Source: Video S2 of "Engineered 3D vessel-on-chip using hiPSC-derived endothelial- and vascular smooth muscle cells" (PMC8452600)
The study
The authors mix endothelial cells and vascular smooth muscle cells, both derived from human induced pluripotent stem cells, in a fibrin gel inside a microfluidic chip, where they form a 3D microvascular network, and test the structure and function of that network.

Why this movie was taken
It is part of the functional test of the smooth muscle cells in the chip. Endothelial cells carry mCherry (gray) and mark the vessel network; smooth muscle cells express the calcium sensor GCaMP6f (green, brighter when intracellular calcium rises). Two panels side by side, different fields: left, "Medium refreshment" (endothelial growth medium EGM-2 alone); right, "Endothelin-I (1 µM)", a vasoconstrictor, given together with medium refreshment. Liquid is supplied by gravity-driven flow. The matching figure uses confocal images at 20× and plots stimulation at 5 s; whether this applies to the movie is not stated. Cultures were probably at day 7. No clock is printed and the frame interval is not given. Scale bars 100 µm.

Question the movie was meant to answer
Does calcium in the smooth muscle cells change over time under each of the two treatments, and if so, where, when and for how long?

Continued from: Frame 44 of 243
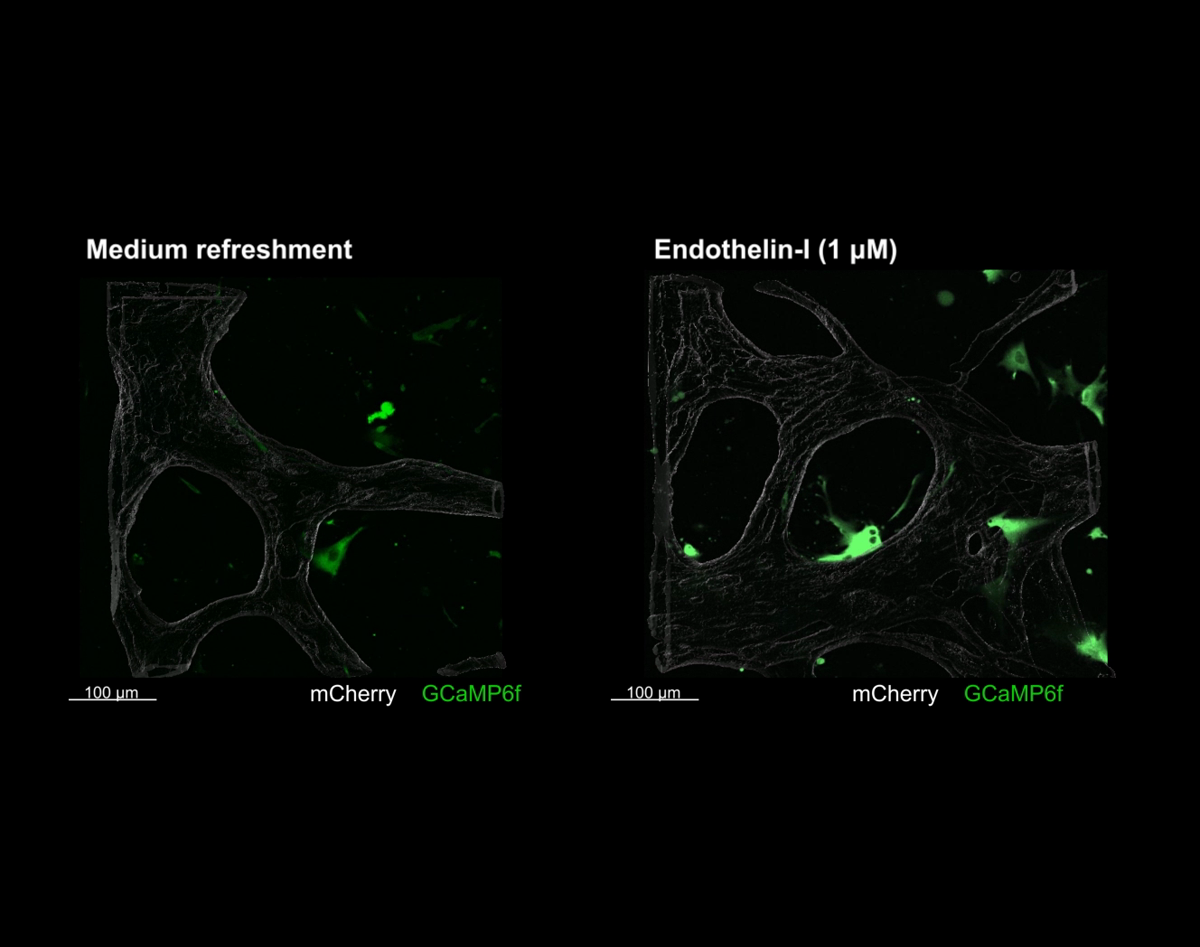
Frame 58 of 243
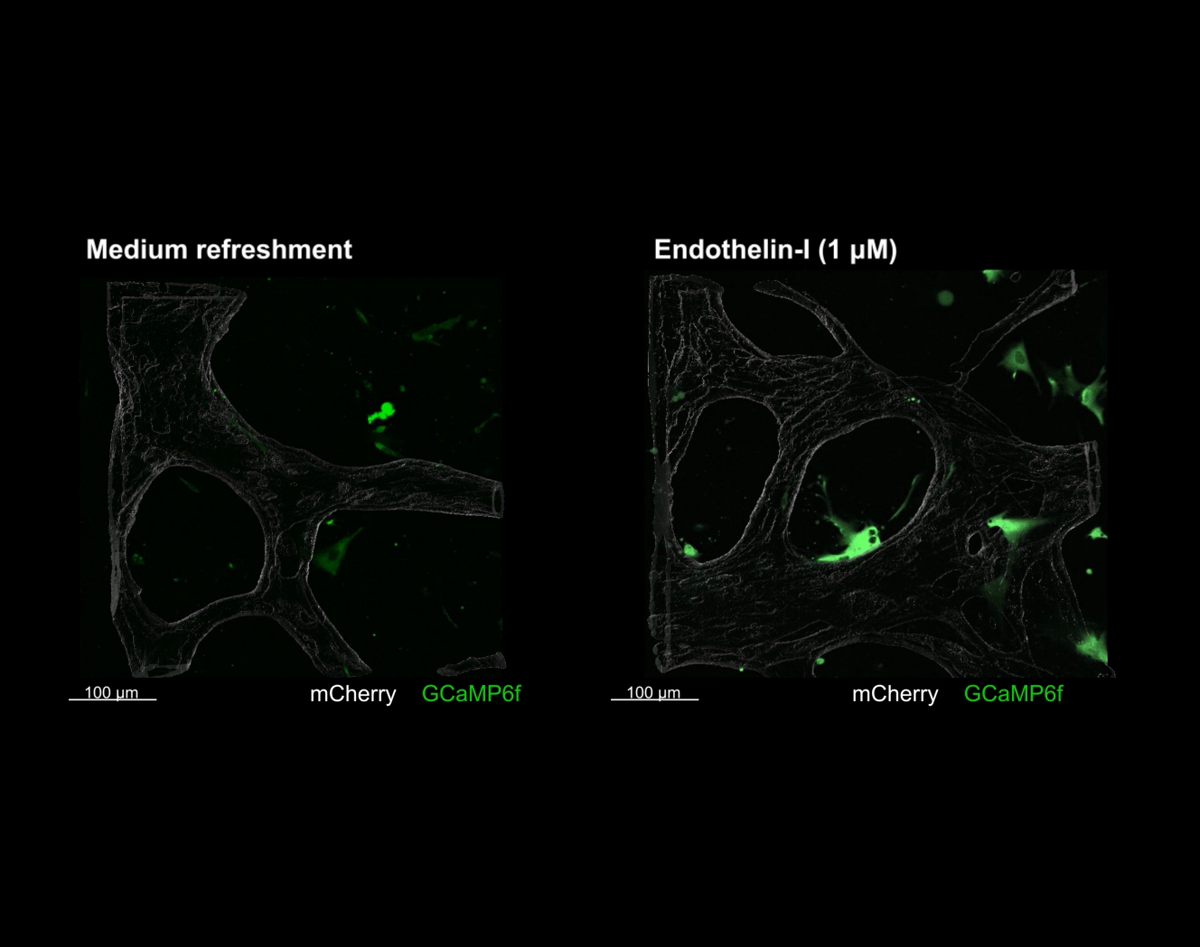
Calcium is now being cleared in both fields. In the medium field, the muscle cell in the gel beside the vessel branch loses GCaMP6f signal steadily until only a dim body with its dark nucleus remains, and the vessel-wall cell's last streak has almost gone. The small cell at the far field edge and the streak in the gel island also drop. The faint cell beside the bright clump loses only a little, and the small body by the branch still gains slightly, so cells recover on their own schedules as pumps outpace release and entry.

In the endothelin field, the cell over the vessel and the vacuolated cell still hold most of their rise, though the latter has begun to fall and parts of it may remain saturated. The two outer-edge cells and the small rounded cell in the far gel island have lost about half of theirs, and the strand on the central island more. In human pulmonary artery muscle cells endothelin-1 gives a calcium peak lasting minutes, then a lower, prolonged phase (PMC3471877). The decline here may be the end of such a first peak, through receptor desensitisation or store depletion.

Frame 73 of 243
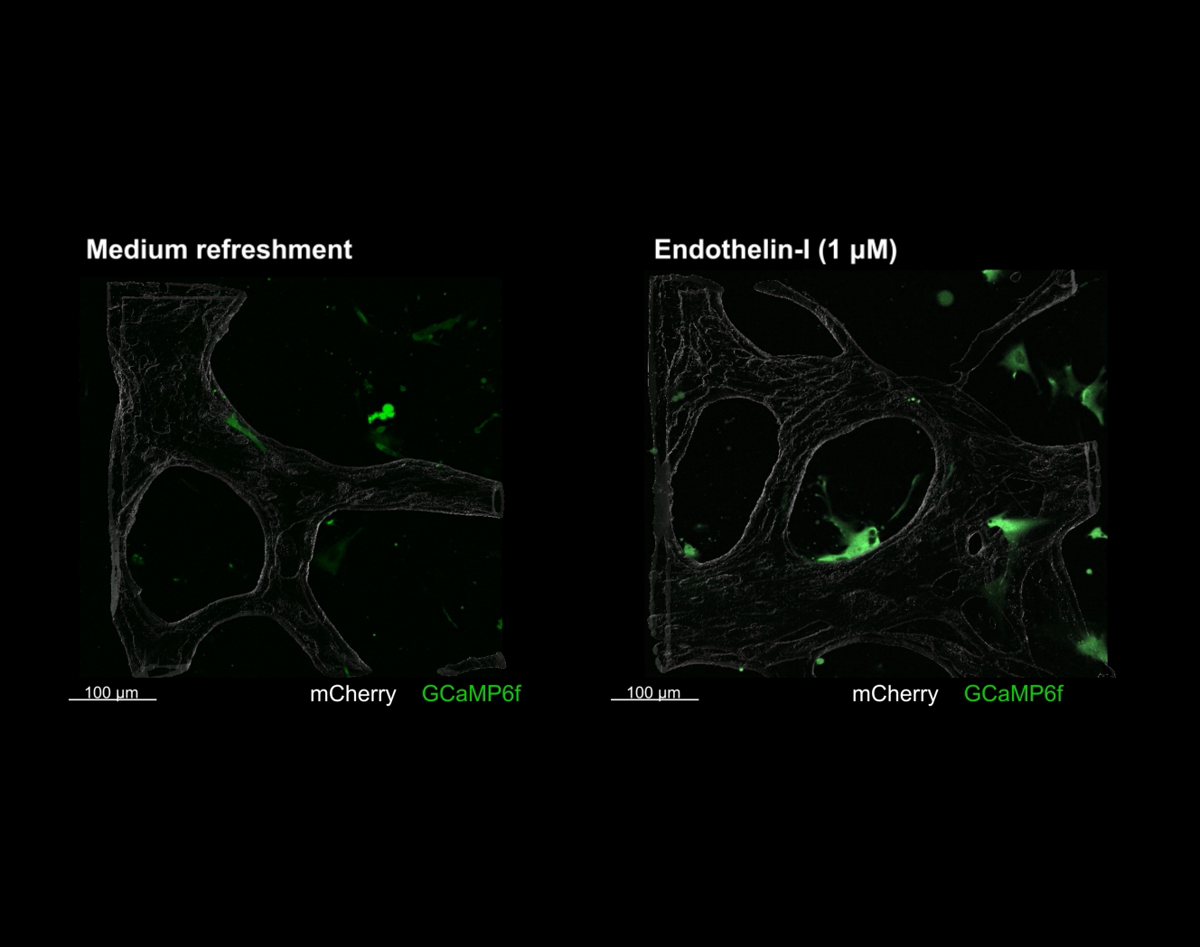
The muscle cell on the medium-field vessel wall is starting another calcium release, after its last had almost completely cleared. GCaMP6f signal returns along the curve from trunk to side branch, peaks first at the trunk end, then extends along the cell, with the side-branch end still catching up. The previous release also led at the trunk end but crossed the cell faster, so the initiation site is probably the same and only the spread is slower. A repeat suggests that SERCA has refilled the stores enough for another regenerative release. It favours an oscillating, perhaps spontaneous, cell over a single reaction to medium exchange, although continuing flow could also re-trigger it. The gel cell beside the branch is now near rest, while the faint cell beside the clump brightens a little again and a slim cell in the far gel starts a slow rise.

In the endothelin field, the vacuolated cell now loses calcium quickly, falling to under half of its rise, and the lower outer-edge cell to about a quarter. The cell over the vessel declines more slowly. Most of these cells fall steadily without a rebound, in contrast with the medium cell's renewed rise.

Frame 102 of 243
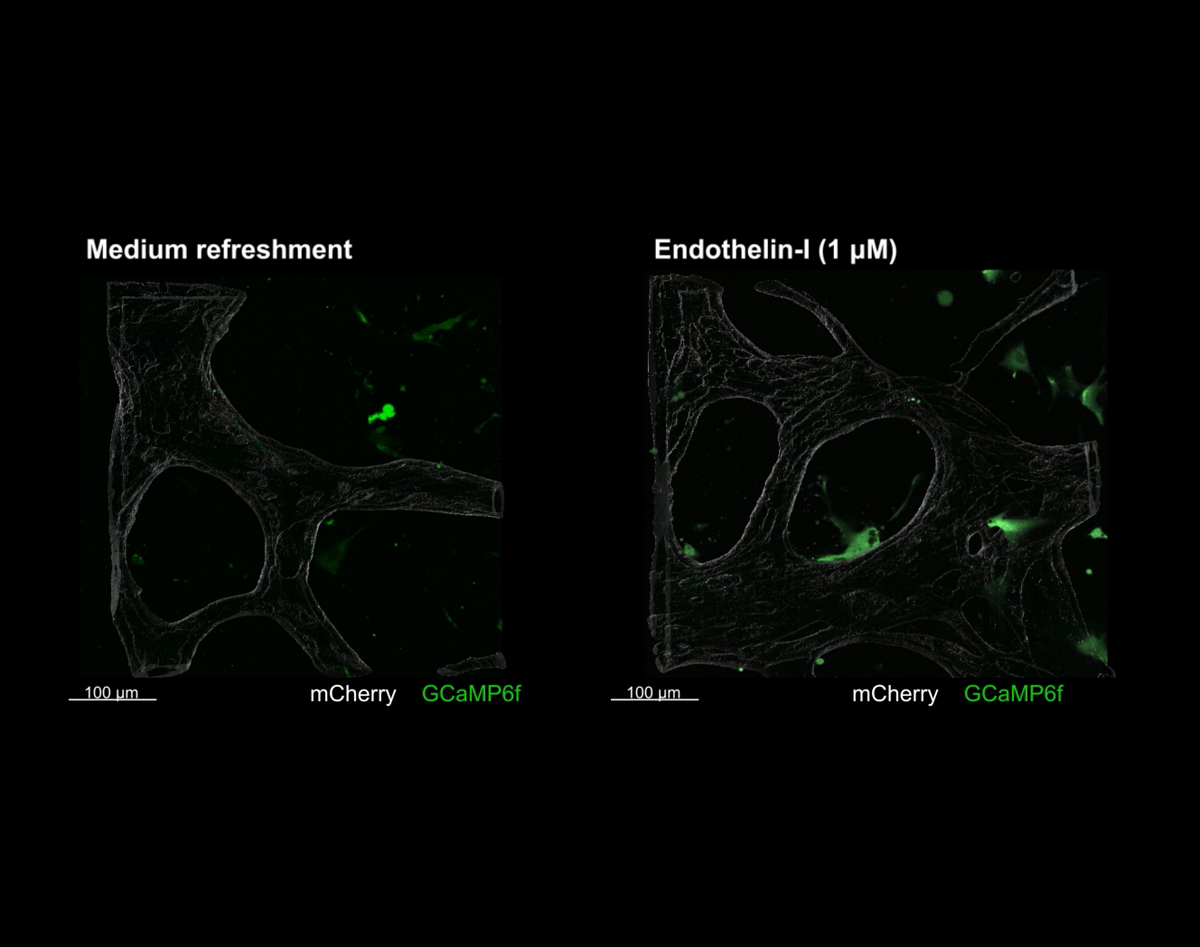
The vacuolated cell in the endothelin field completes its recovery: its GCaMP6f signal falls almost to its starting brightness, so what remains is the high baseline it began with. Its corner on the gel rim also rounds slightly, perhaps a small retraction, though a tilt in focus could look similar. The strand beside it, the vessel-wall cells around the central island and the lower outer-edge cell are nearly at baseline too. The cell over the vessel keeps about two fifths of its rise and the cell near the thin sprout about a quarter, so calcium leaves each cell at its own pace, by receptor desensitisation, reduced entry or active pumping. Bleaching alone would not end some responses so much sooner than others.

In the medium field, the vessel-wall cell's wave reaches the side-branch end, then drains until the cell merges with the vessel background, that end again the last to go dark. Rise and full recovery fit store release followed by SERCA refilling. The slim cell in the far gel reaches a broad peak and the elongated cell near it starts to brighten, both much more slowly than the wall cell, so calcium activity there has not ended.

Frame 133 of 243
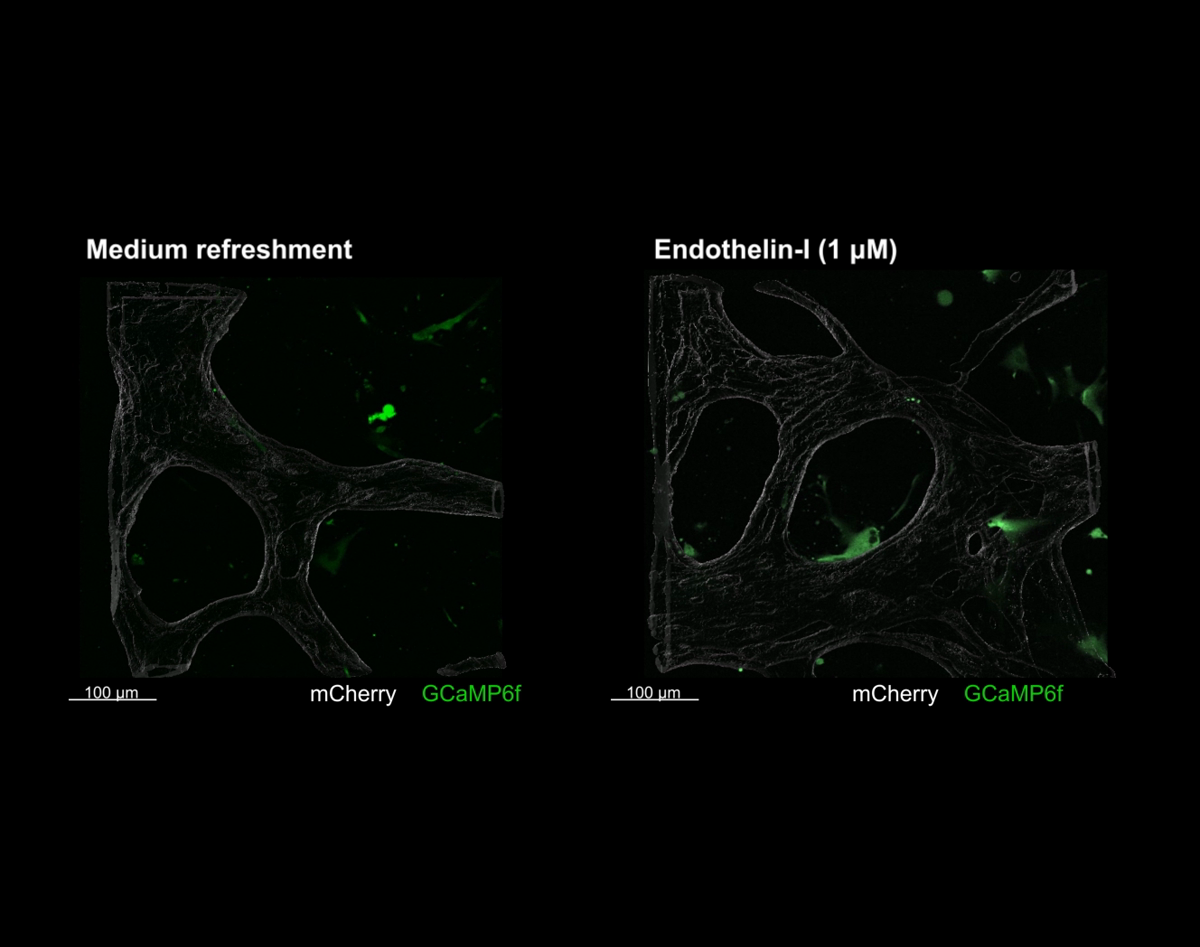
A muscle cell in the endothelin field fires again after returning to baseline, so renewed release is not confined to the medium field. The slim cell in the vessel wall on the far side of the central gel island brightens from its lower end, fills, and begins to fade, reaching about two fifths of its first response. Endothelin may have left enough signalling for another IP3-driven release once SERCA refilled the stores, or the cell may oscillate on its own.

Its neighbours recover unequally. The cell near the thin sprout loses signal until its body and short tip are dim, and the faint cell below the one over the vessel almost disappears, while the cell over the vessel still keeps about a quarter of its rise. The vacuolated cell sits steadily at its starting brightness, so its glow no longer reports elevated calcium.

In the medium field, an elongated cell out in the gel, beyond the bright clump, rises over about thirty frames, with more of its process becoming visible, then starts to turn down. A slim cell near it is also still above its starting level. These slow rises away from the vessel fit spontaneous release, or a delayed reaction to refreshment. The wall cell stays quiet.

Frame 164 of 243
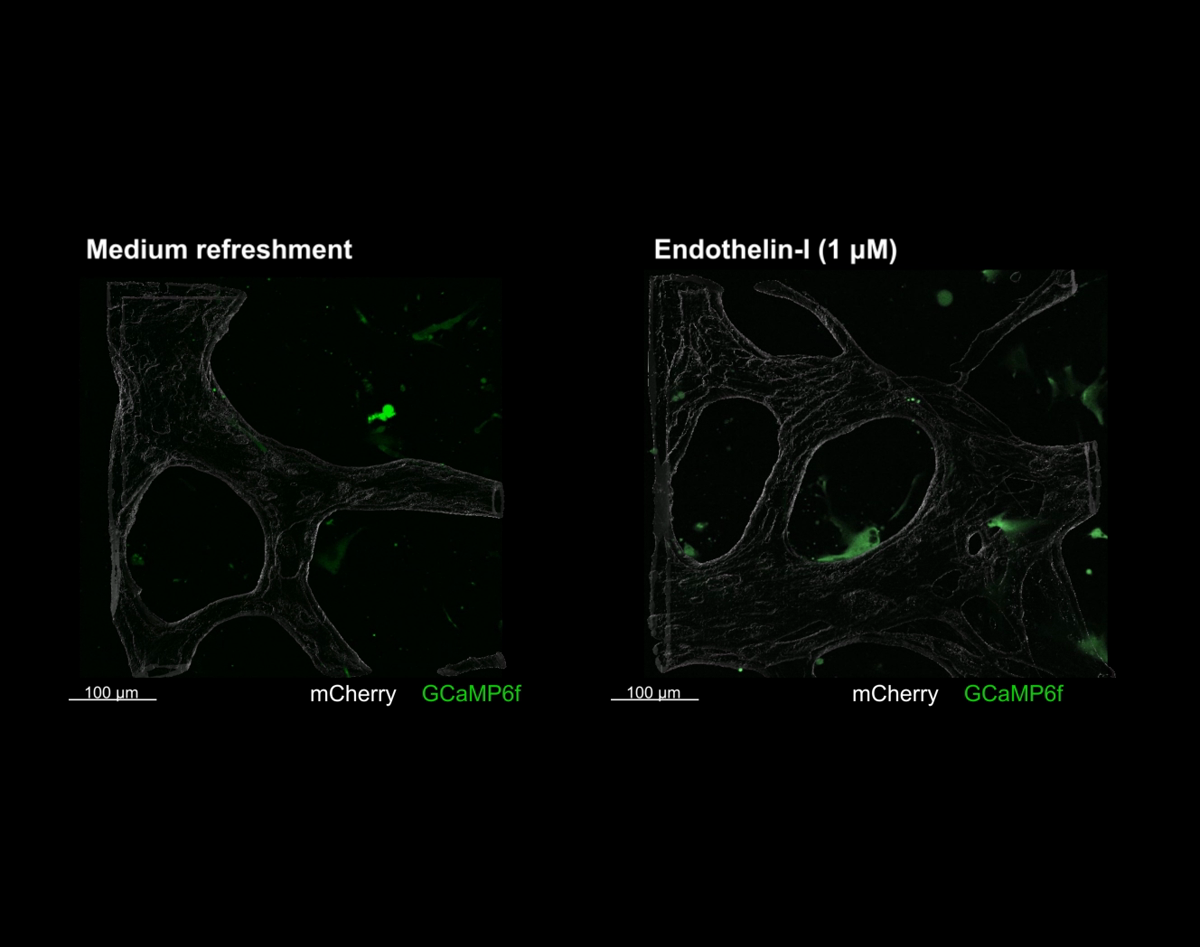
The muscle cell on the medium-field vessel wall releases calcium yet again, so it is a repeating oscillator, though not a regular one: the quiet gap before this event is clearly longer than the one before, about 70 frames between peaks instead of 47. GCaMP6f signal returns at the trunk end, takes about nine frames to reach the side-branch end and then drains, with that end again the last to darken. The repeated pattern points to a fixed release site. Each wave is also smaller than the last and this one crosses the cell more slowly, which could mean less complete store refilling or a fading drive from the medium change. The elongated cell beyond the bright clump dims again, so its rise was also transient.

In the endothelin field, the slim cell in the vessel wall completes its second transient and goes dark. Late in the interval a small rounded body in the far gel island, quiet through the first response, begins to brighten sharply while the dots around it do not change, perhaps a delayed response or failing calcium control. The cell near the thin sprout reaches its starting level and the cell over the vessel loses a little more, while the vacuolated cell stays at baseline.

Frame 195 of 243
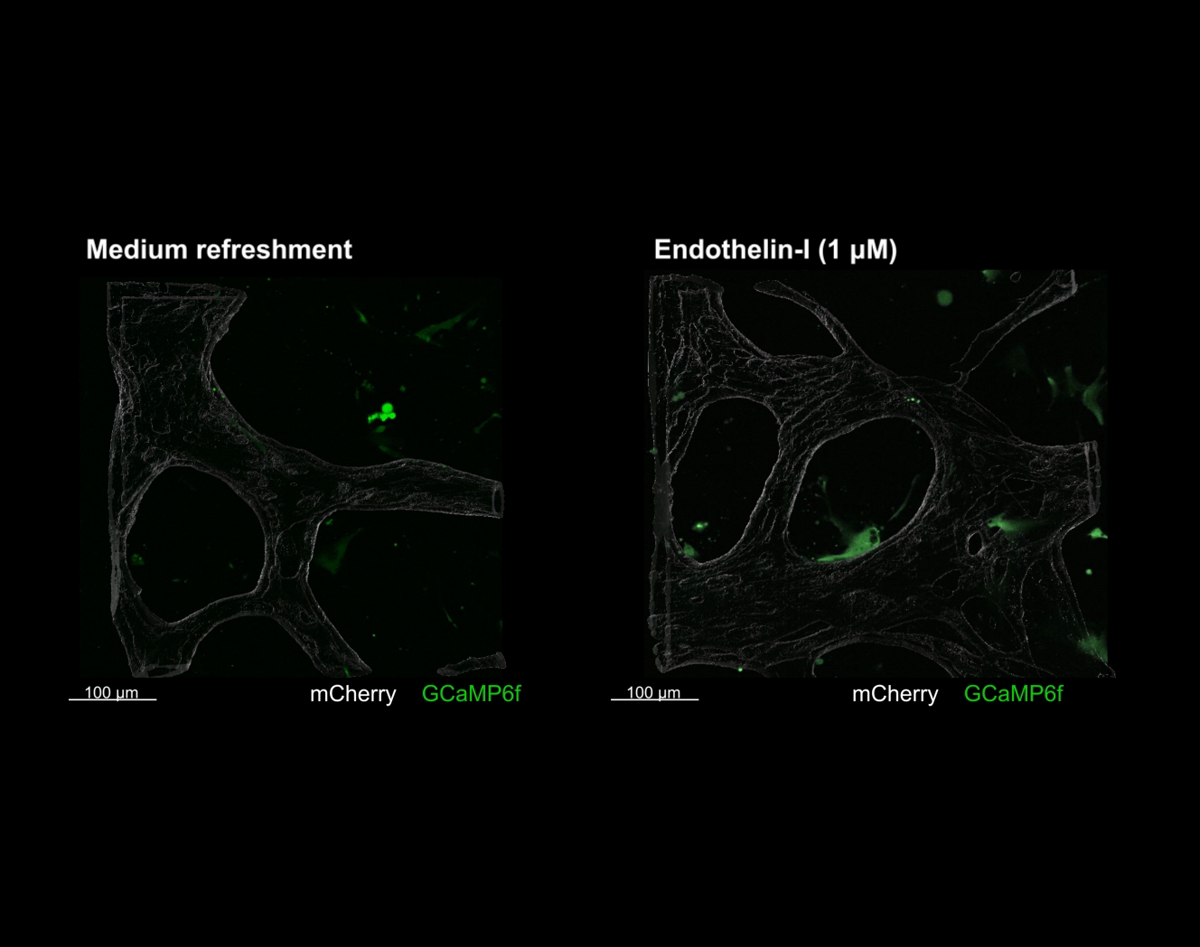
A small rounded body in the far gel island of the endothelin field becomes strongly bright and then holds there, while most cells around it have recovered. Its GCaMP6f signal climbs over about thirty frames and levels off without falling. Nearby dots and the rounded cell beside it stay constant, so a focus change is unlikely. A slow rise with no recovery could be a late, sustained endothelin response, but in so small and rounded a body it may instead mark a stressed or dying cell losing control of its calcium.

The cell over the vessel dims slightly further, chiefly along its tapering tail, and is now close to its starting level. The vacuolated cell stays at baseline.

In the medium field, the vessel-wall cell loses its last trace of signal and stays quiet, which fits a cell refilling its stores or losing its drive. The faint cell beside the bright clump rises a little once more and fades, its third and weakest rise, so the wall cell is not the only one there that repeats. The cell beside the branch and the elongated cell sit near their dim resting level. The bright clump separates into more distinct rounded lobes, which would suit blebbing, dying cells, though a focus shift could do the same.

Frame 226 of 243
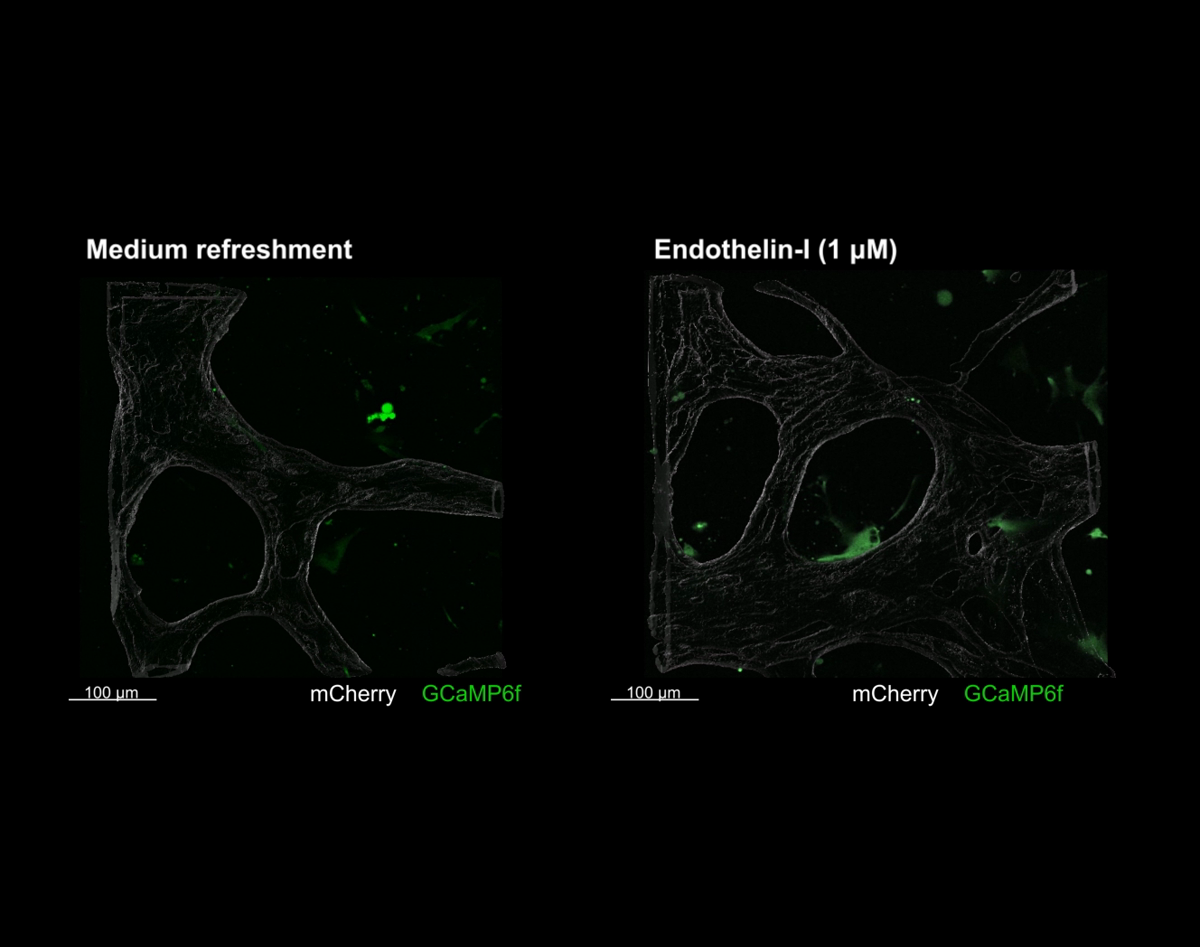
The slim muscle cell in the vessel wall of the endothelin field fires a third time, brightening and fading within about twenty frames, so it now behaves as a weak, repeating oscillator beside the central gel island. Its two late releases are alike in size and much smaller than its first, which fits a cell with low remaining drive whose stores refill between events. In intact artery, repeated and unsynchronised waves in single muscle cells can add up to steady tone (PMC3567057), but one cell here cannot show that.

Calcium finishes draining from the cell over the vessel, whose GCaMP6f signal returns almost to its starting level, with the end near the small gel opening staying brightest as it was at the start. The vacuolated cell and the strand beside it remain at baseline, and the small rounded body in the far island holds its high level.

In the medium field no muscle cell clearly fires. The vessel-wall oscillator stays dark, but its silence is only a little longer than its previous interval between releases, so it may not have stopped. The bright clump keeps the same lobes, giving no support to ongoing blebbing.

